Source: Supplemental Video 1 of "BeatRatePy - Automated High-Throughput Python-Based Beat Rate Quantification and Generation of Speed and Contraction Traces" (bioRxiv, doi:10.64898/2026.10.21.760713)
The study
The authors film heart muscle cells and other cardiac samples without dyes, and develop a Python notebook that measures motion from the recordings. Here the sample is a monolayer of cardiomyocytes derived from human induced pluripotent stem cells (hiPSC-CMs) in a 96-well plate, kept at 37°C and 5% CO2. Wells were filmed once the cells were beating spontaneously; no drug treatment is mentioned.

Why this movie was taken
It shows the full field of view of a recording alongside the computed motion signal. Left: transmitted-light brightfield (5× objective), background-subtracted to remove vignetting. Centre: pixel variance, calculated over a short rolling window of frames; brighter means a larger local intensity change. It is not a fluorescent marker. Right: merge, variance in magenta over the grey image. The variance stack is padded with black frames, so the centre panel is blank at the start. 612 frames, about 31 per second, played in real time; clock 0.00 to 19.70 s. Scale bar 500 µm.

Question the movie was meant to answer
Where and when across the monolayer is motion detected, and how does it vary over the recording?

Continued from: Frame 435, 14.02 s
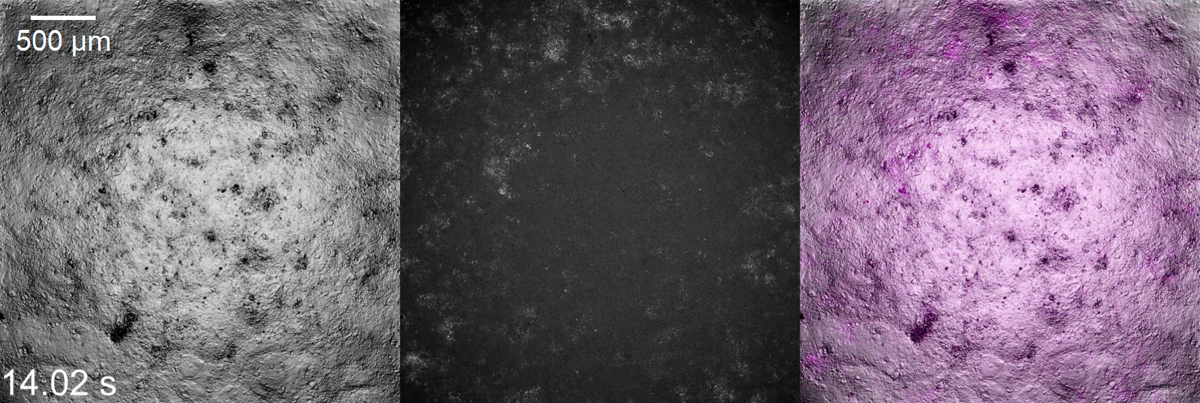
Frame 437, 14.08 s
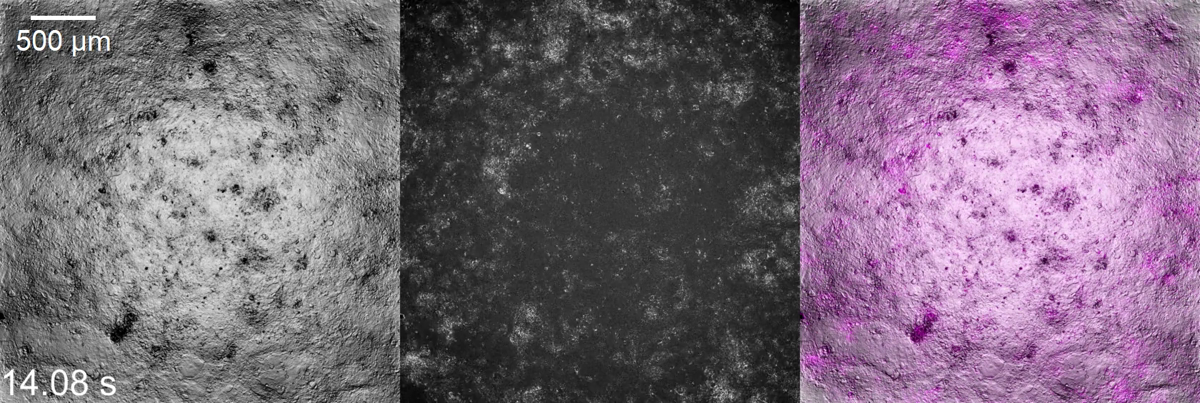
The sheet's sixth contraction spreads from a patchy start to nearly the whole monolayer within about 0.06 s. At 14.02 s motion was clearest in the upper and left regions, with fainter patches at the lower left and right flank. By 14.08 s the right flank and lower half have strengthened markedly, while the left-of-centre patch has changed less. This is probably the fast rise of shortening, as L-type calcium entry triggers sarcoplasmic-reticulum release and cross-bridges form almost together in gap-junction-coupled cells.

The upper and left regions lead by no more than about a frame, so their dominance at 14.02 s partly reflects catching the beat at its onset. Larger movement or richer texture there could also make them visible first, and the filling rolling window exaggerates the growth, so the lag gives no conduction speed.

Brightfield features are now leaving their resting positions, by roughly 1 µm about 0.1 s into each beat. About one clearly moving patch in eight first goes opposite to where it ends in the earlier holds. Early-shortening cells probably stretch or drag their neighbours before the neighbours' own shortening wins, so the sheet does not contract as one uniform unit. Variance is weakest in the centre, but features there are displaced too.

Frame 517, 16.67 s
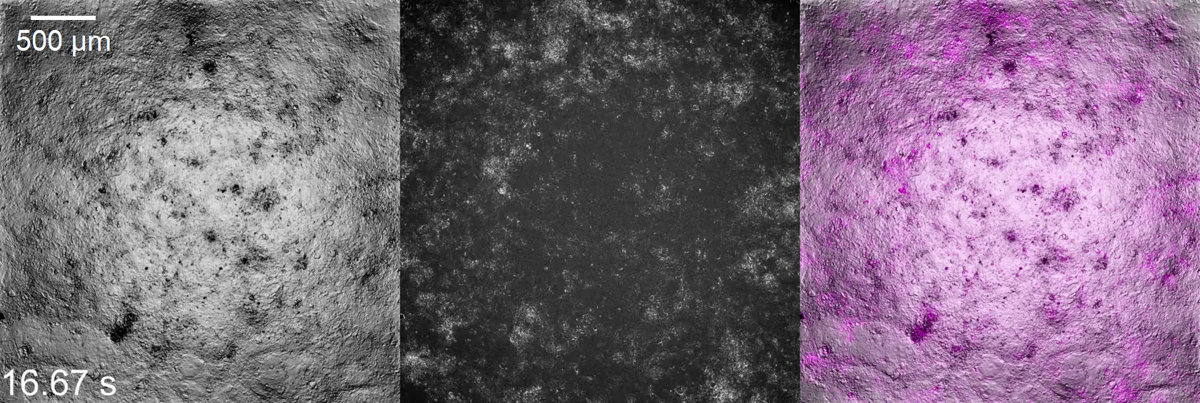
The cardiomyocyte sheet completes its sixth beat, rests and enters a seventh on time. By 14.47 s only faint patches move, mainly toward the periphery, probably near peak shortening. Strong motion at 14.99 s then fits relengthening as calcium is cleared and cross-bridges detach. The sheet is quiet at 15.37, 15.76 and 16.28 s, consistent with diastole.

At 16.67 s motion reproduces the 14.08 s pattern almost patch for patch, including the upper region, left-of-centre patch and right flank. Because that pattern had been changing within 0.06 s, the two views probably catch nearly the same phase, putting this interval close to 2.6 s, about 23 beats per minute. Such repeatability suggests stable pacemaking, similar activation and fixed mechanical or textural differences across the sheet.

Relengthening at 14.99 s is distributed differently, with a stronger upper-right patch and a weaker left-of-centre one. Regions probably relax at different speeds or times, so texture alone does not set the pattern, though sampling phase also contributes.

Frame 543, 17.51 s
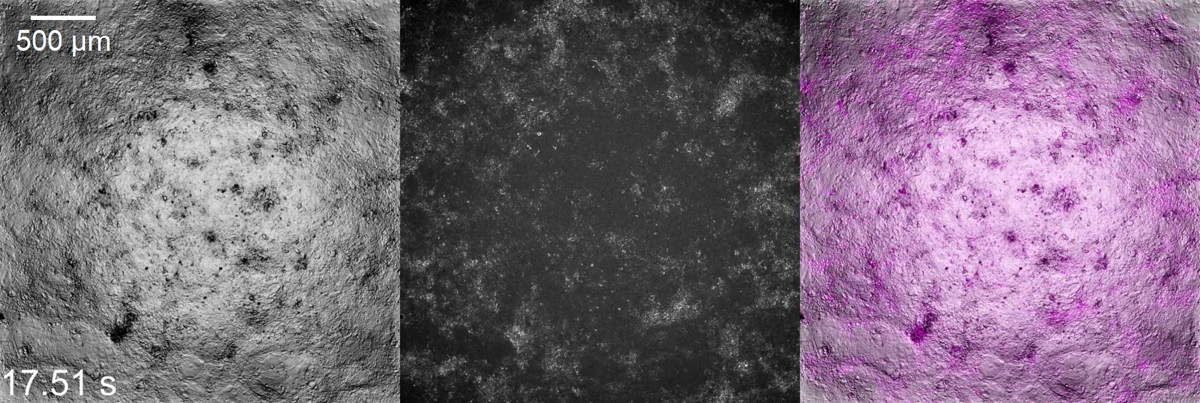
The cardiomyocyte sheet passes through its contraction peak and begins relengthening, upper region first. Motion weakens by 16.80 s, remains along the flanks and edges at 16.93 s, leaves only traces at 17.05 s, mainly toward the lower corners and upper edge, and is near baseline at 17.18 s. In this brief stillness brightfield features are at their greatest displacement, so the tissue is held shortened, probably by attached cross-bridges. Motion returns by 17.38 s, strongest in the upper region and upper flanks, then becomes more even by 17.51 s as the lower half strengthens. Upper cells may clear calcium or repolarise sooner, though passive tugging could contribute.

The first bout does not fade evenly: the left-of-centre and upper-right patches are at least as strong at 16.93 s as at 16.80 s. Shortening has a fast step, which produces most of the displacement within about 0.1-0.2 s, and a slower one that lasts until about 0.4 s after onset. During the slow step some patches reverse direction before settling, which fits late-shortening cells pulling back tissue that was first drawn toward their neighbours. The sheet as a whole does not recoil toward rest before the second bout.

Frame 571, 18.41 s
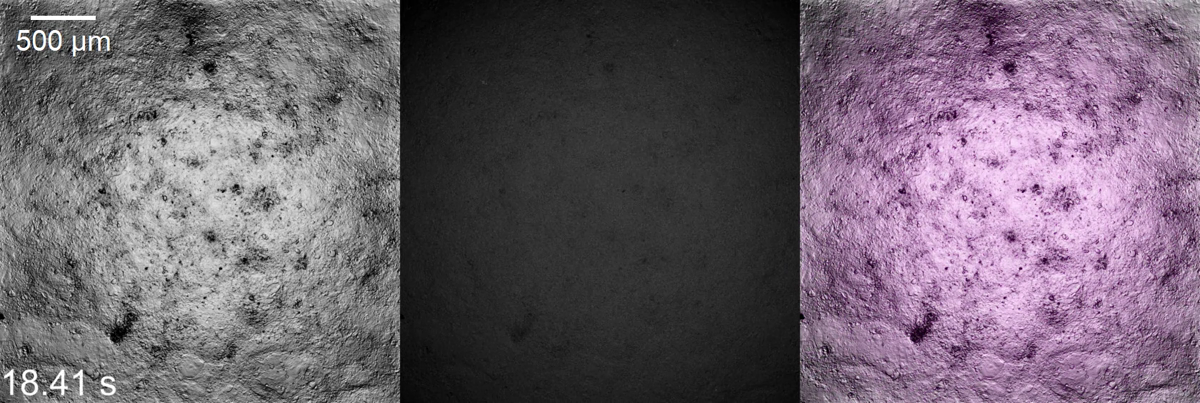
The cardiomyocyte sheet finishes its seventh beat, upper region first, and settles into rest. By 17.70 s motion survives faintly, mainly in the lower half and right flank. Variance is at baseline from 17.83 through 18.41 s, while brightfield features still creep the last few per cent back to rest. The cells are probably in diastole, with calcium low, few cross-bridges attached and pacemaker depolarisation proceeding unseen.

The upper region both began this relengthening first and stopped first. Weak motion there cannot easily explain its early end, because it was the strongest region at 17.38 s. The order runs broadly from upper left to lower right, with the start about 0.07 s later in the lower third than in the upper. Shortening began across the sheet within about a frame, so earlier activation cannot explain most of this; shorter action potentials, faster calcium clearance or easier passive recoil in the upper region fit better. In another spontaneously beating hiPSC-cardiomyocyte sheet, relaxation likewise started in one region and did not follow excitation (PMC7511828).

The remaining patches resemble those at 2.20 s, six beats earlier. That 15.5 s separation gives about 2.6 s per cycle, matching the onset-based estimate, so relaxation is as regular as contraction. An eighth beat is due near 19.2 s; the present stillness is therefore expected and does not suggest slowing.

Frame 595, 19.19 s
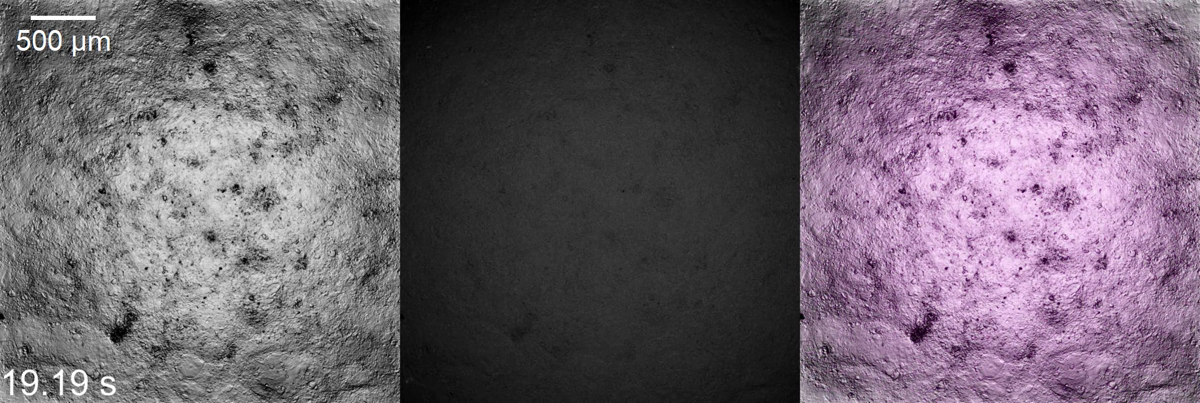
The cardiomyocyte sheet as a whole stays mechanically at rest through 19.19 s, with variance at baseline and clumps and texture holding position. The cells are probably late in diastole, with calcium low and few cross-bridges attached, while pacemaker currents and spontaneous calcium cycling bring the membrane toward threshold unseen.

This rest has lasted about 1.4 s, close to the first fully recorded rest between beats. Projecting the 2.6 s cycle from the sixth and seventh beats puts the eighth onset at about 19.2 s, so the sheet is at its expected firing time rather than clearly late. A delay of one or two frames would be ordinary variation; only continued stillness would suggest slowing.

The lower streak moves at about 18.7 s and the upper-left ring from about 18.7 s, fading without recruiting neighbours. These are the sites that have moved once in every earlier rest. The ring again comes about 2.2 s after the last beat began, so it is locked to the sheet's cycle and is not loose debris. A small, poorly coupled cell group twitching in late diastole fits best, from its own action potential or from spontaneous calcium release. Since it does not spread, nothing yet shows where the next beat will start.

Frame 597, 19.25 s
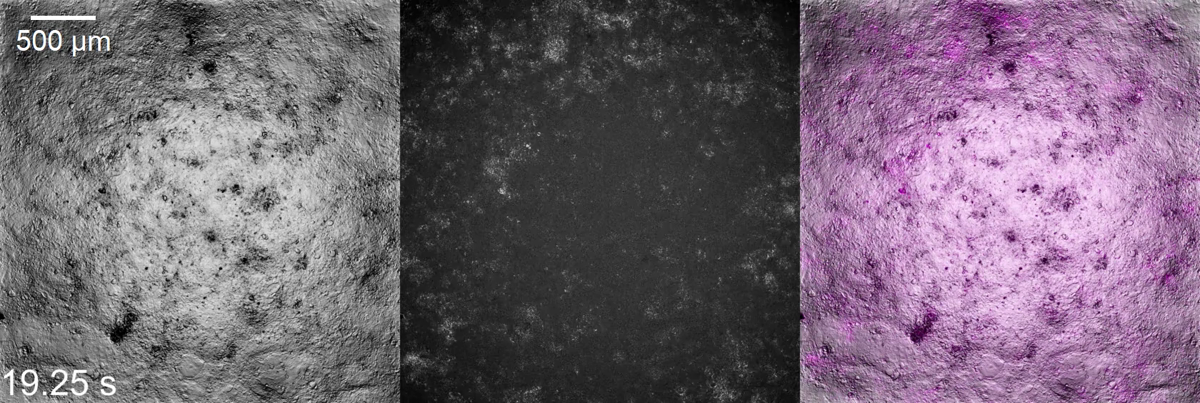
The cardiomyocyte sheet fires its eighth beat on schedule, ending diastole within about 0.06 s. Variance was at baseline at 19.19 s, but by 19.25 s motion is scattered across the monolayer, clearest in the upper region and the left-of-centre patch, weaker along the right flank and toward the lower corners, and weakest in the centre. Calcium entry and sarcoplasmic-reticulum release are probably driving rapid cross-bridge formation in coupled cells.

This closely resembles the early pattern at 14.02 s, two beats before, and so again favours slightly earlier or stronger movement in the upper and left regions. Distant patches appear almost together, however, so no pacemaker site or conduction speed can be read. The upper-left ring that moved about 0.5 s earlier is not where this motion radiates from.

Seven cycles now span about 18.1 s, or 2.6 s each and 23 beats per minute, with intervals between about 2.5 and 2.65 s and no sign of slowing. Only the start of the beat is seen here, but brightfield features are already leaving their resting positions as they did at the start of earlier contractions.

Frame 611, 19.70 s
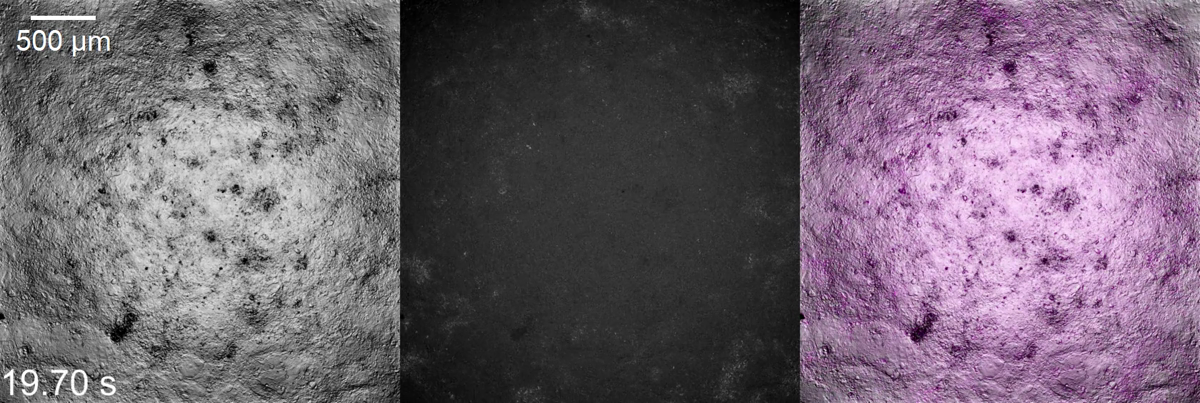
The cardiomyocyte sheet carries its eighth contraction to about its peak as the recording ends. Motion spreads from the upper and left regions to nearly the whole monolayer by 19.32 s, including the lower half and right flank, then weakens by 19.51 s. By 19.70 s only traces remain, mainly toward the lower corners and right flank. The fast rise fits near-synchronous calcium release in coupled cells, and the slower fade fits shortening that decelerates as force meets the resistance of neighbours and substrate.

The sheet reaches this stage about 0.5 s after onset, as in the earlier beats, so contraction timing has changed little over seven cycles of about 2.6 s (23 beats per minute). Brightfield features have reached the same displaced positions as in earlier holds, so the near-stillness is held contraction, not diastole; relengthening falls outside the recording.

The repeated regional pattern supports stable coupling and mechanics, but neither pacemaker site nor force can be read. Each pair of bouts is one beat, so counting every motion peak would double the true rate.

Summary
This hiPSC-cardiomyocyte sheet behaves as a coupled, spontaneously beating tissue. In such cells, pacemaker currents and calcium cycling trigger action potentials that gap junctions spread. Calcium release then drives cross-bridge formation, and calcium removal permits relaxation; none of these steps is imaged here.

The sheet rested until about 1.1 s, then moved almost everywhere at once. Each cycle contains a first bout of motion lasting about 0.4-0.5 s, a near-still gap of 0.15-0.2 s, a second bout of similar length, and about 1.3-1.4 s of rest. These are shortening, a hold, relengthening and diastole of one beat: tracked in brightfield, the tissue moves about 1-2 µm away from rest in the first bout, stays there through the gap, and returns in the second. Coupled double beats are therefore excluded. A slow tail of relengthening, about a tenth of the displacement, continues into the rest where variance is already flat.

Onsets near 1.1, 3.7, 6.3, 8.9, 11.4, 14.0, 16.6 and 19.2 s give 2.6 s per cycle (23 beats per minute), with intervals of 2.53-2.65 s. Seven beats finish; the eighth is cut off at about its peak.

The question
The movie answers when motion occurs clearly, and where with one caution. Motion spans the monolayer in paired bouts separated by rest. Variance is strongest in upper, left and peripheral patches and weakest in the centre (1.94, 16.67 s), yet larger features in the centre are displaced at least as far (about 2 µm against 1.4-1.6 µm toward the periphery), so variance is not a map of displacement.

Shortening begins across the field within about one frame (14.02-14.08 s). Relengthening starts and ends later toward the lower right, by about 0.07 s between the upper and lower thirds (17.38-17.70 s). The pattern varies strongly within each cycle but hardly between cycles: 6.78 and 19.70 s, five beats apart, nearly match. Neither view gives force, separates active from passive movement or locates a pacemaker.

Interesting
1. Contraction is almost synchronous but relaxation is not. Conduction at 9-23 cm/s, as in other hiPSC-cardiomyocyte sheets (PMC7844414, PMC7511828), would cross the field in about a frame, so activation order explains little of the lag. Upper cells may have shorter action potentials, clear calcium faster or recoil more readily. The order is secure; the cause is not. Voltage and calcium dye mapping with motion tracking would separate these causes.

2. Some tissue moves the wrong way first. In the first 0.1 s about one clearly moving patch in eight shifts opposite to its final displacement, then reverses by about 0.3 s, at the same places each beat. Early-shortening cells probably stretch neighbours that shorten later. I am confident of the pattern and moderately sure of the mechanism. Traction-force microscopy would test it, and partial myosin inhibition should weaken it.

3. Two tiny sites move alone in every rest. A ring-like spot about 70 µm across in the upper left moves out and back 2.1-2.2 s after each beat begins, 0.3-0.5 s before the next, without recruiting neighbours; a streak near the lower edge also moves once per rest, less regularly. Being locked to the cycle, they are unlikely to be drifting debris. Poorly coupled cells firing on their own, or spontaneous calcium release late in diastole, could explain them; a tethered structure swinging passively is the main alternative. The ring's long lead and lack of spread make it an unlikely pacemaker. Calcium imaging at that spot, with and without ryanodine, would discriminate.

